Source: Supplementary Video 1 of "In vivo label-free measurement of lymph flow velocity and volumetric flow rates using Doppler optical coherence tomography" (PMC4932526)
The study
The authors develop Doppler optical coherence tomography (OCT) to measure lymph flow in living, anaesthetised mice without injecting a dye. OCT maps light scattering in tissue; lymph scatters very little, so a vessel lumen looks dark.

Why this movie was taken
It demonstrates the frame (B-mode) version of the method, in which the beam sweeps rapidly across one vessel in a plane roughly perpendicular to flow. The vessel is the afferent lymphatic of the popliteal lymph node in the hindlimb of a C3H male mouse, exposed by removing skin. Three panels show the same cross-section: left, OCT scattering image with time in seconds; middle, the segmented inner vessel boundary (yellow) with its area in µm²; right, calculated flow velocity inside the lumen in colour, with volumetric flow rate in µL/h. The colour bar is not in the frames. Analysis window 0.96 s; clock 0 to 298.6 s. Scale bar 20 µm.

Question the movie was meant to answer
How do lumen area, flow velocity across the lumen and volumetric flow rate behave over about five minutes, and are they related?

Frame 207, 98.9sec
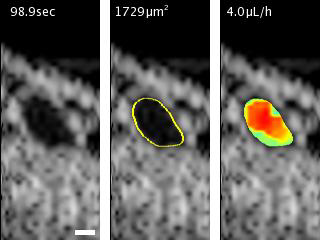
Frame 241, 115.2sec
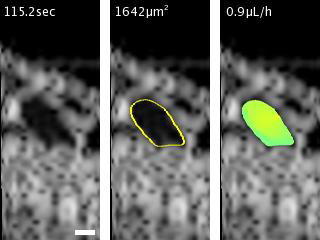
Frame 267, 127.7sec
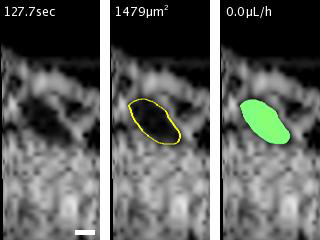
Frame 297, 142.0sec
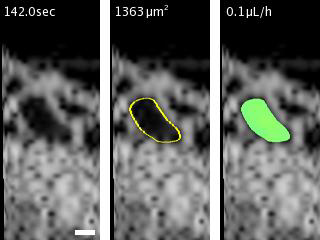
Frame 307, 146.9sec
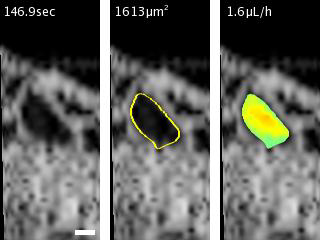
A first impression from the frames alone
Fill, hold, then release: lymph stops while the lumen is widest, then flows on as the lumen narrows. Seen: after the 98 s pulse, flow is 0.0 µL/h by 102.7 s while area stays near 1880 to 1915 µm² at 107.5 to 108.5 s. Flow then resumes in the same direction at 0.4 and peaks at 1.0 µL/h (114.2 s) as area falls to 1642 and then 1454 µm². After the 145 s pulse, area reaches 1902 µm² with flow near 0.1, then 0.4 µL/h flows as the lumen narrows. Area and flow are therefore related in opposite ways: strong pulses go with widening, these later movements with narrowing. A filled vessel that rests for seconds and then discharges is unlike simple elastic recoil, which should begin draining at once unless an outlet is shut. Inference: a nearby valve may close and reopen, or stretch may trigger a slow local contraction after a delay. The later strong pulses lack clear distension, so the mode seems to need a full vessel.

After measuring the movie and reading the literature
Lymph vessel fills, pauses, then drains weakly
In one mouse leg lymph vessel, two of seven strong lymph pulses left the vessel wide with little flow for about two to five seconds before a weak forward flow accompanied its narrowing, but over the whole recording weak flow and narrowing coincided no more often than chance.

The reader proposed that this lymph vessel fills, pauses at full width, then discharges as it narrows. The two events cited exist, but the test of a general rule came out against it.

The lumen is narrowing for about 80% of the time between strong pulses. Five of seven weak flow peaks fall in narrowing, which is what random timing would give (p=0.77 and 0.90). Two, at 72 and 286 s, come with widening, and inter-pulse slope and flow are uncorrelated (r=-0.04). Most brisk narrowing happens with flow at the measurement floor (62 of 97 frames).

After the 98 s pulse, flow fell from 4.2 to 0.0 uL/h by 102.7 s, stayed at or below 0.1 until 107.5 s, then rose to 1.0 at 114.2 s. An independent threshold trace gave 1518 um2 before, 1898 in the pause and 1516 after; the short axis went from 32 to 39 to 31 um. The drawn contour's 2110 peak is inflated by a corner bulge. The 145 s event is weaker: flow never reads zero, the pause is about 2 s and narrowing has already begun. The 178 s pulse pauses too, but its weak flow precedes the narrowing; the 261 s pulse releases only 0.2 uL/h. So near-zero flow at full width is seen after four of seven strong pulses, but clear discharge with narrowing after two. All seven widen the lumen, against the reader's statement that later ones do not.

Tissue under the vessel shifts abruptly at 99.7 s and partly returns, so some of the 98 s distension may be displacement. The 145 s event shows no such return.

The best account is ordinary pumping: a bolus fills the segment, flow stops when pressures balance or a valve closes, and the segment empties, usually too slowly to register. The released volume needs about 2-4 mm of vessel to narrow together, an inference against one local squeeze. Valve closure and stretch-triggered contraction are untested; no valve, pressure or muscle signal is recorded.

The source paper plots these traces in Fig. 4e-g and Supplementary Fig. 7c, which shows the weak pulses are not wrapping errors. It comments only that area changes 'in accordance with' flow pulses. Filling and emptying flow phases are known in isolated vessels and models (PMC5608746). What remains is a two-event illustration from one vessel in one animal. The other movie cannot test it.

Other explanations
These overlap as components and need not sum to one. 
1. Outlet valve closes then reopens: about 0.3. For: 5 s near-zero flow at full width. Against: no valve state is recorded; balanced pressures give the same trace. 
2. Stretch-triggered delayed local contraction: about 0.15. For: the two largest distensions have the clearest discharge. Against: narrowing also follows smaller ones; steepest narrowing comes 7.5 to 29.8 s after the pulse; it is slow; n=2. 
3. Passive slow run-off or elastic recoil into a falling downstream pressure: about 0.35. For: narrowing occupies about 80% of inter-pulse time, mostly with flow at floor. Against: the 5 s hold at 98 s. 
4. Coincidence: weak upstream pulses arriving while the vessel happens to be shrinking, about 0.3. For: 5 of 7 is at chance and two weak pulses arrive with widening. Against: 114 s has both the largest narrowing slope and the largest weak flow. 
5. Tissue moving through the plane: about 0.15 for the 98 s event. For: deep speckle changes abruptly at 99.7 s and recovers with area (93~106 s 0.41; 93~118 s 0.72), and across the movie speckle similarity falls as area difference grows. Against: flow began at 95 s, and the 145 s event lacks shift-and-return (0.63, 0.69, 0.68). 
6. Snake error: explains the 2110 peak, not the distension. 
7. Doppler wrapping: only the strong pulses are remapped; the weak ones are well below the limit (Supplementary Fig. 7c).

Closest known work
Nearest: PMC5608746 (opened), isolated lymphatics plus model: valve states through the cycle, and a modelled two-peak flow at intermediate valves, one during contraction and one during suction filling. Same: filling and emptying flow phases with opposite diameter change. Differs: ex vivo/model, both-valves-closed interval brief, flow not measured. 
PMC12714131 (opened): in vivo mouse popliteal pressure with diameter; systolic peaks mostly, not always, match local constriction. Same vessel type; no flow. 
PMC6650476 (opened): model where stretch beyond resting radius triggers strong contraction; no in vivo data. 
PMC4531072 (opened): in vivo rat mesenteric diameter with systolic velocity; the passages read do not describe a distended pause. 
PMC4491985 could not be opened. Dixon et al. 2006 on velocity and diameter in rat mesenteric lymphatics was seen only as a citation; it may already contain such loops. 
Left as new: only an in vivo, dye-free area-flow example with a pause at full width, from two events.

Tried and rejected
General link between weak flow and narrowing: not found by correlation or by random-time test; the correlation does detect the strong-pulse widening (r=0.52 on the snake, whole movie). My earlier count of 4 of 7 complete sequences: withdrawn, because the 178 s weak flow precedes narrowing and the 261 s one is near the floor. Need for an unusually full vessel: unproven; pauses also occur at about 1550-1600 um2 but clear discharge does not. Snake artefact alone: rejected. Residual in-plane drift: mostly under 1 pixel at these times. Mean reverse flow: none clear (minimum -0.006 mm/s); local or fast wrapped backflow was not separately tested.

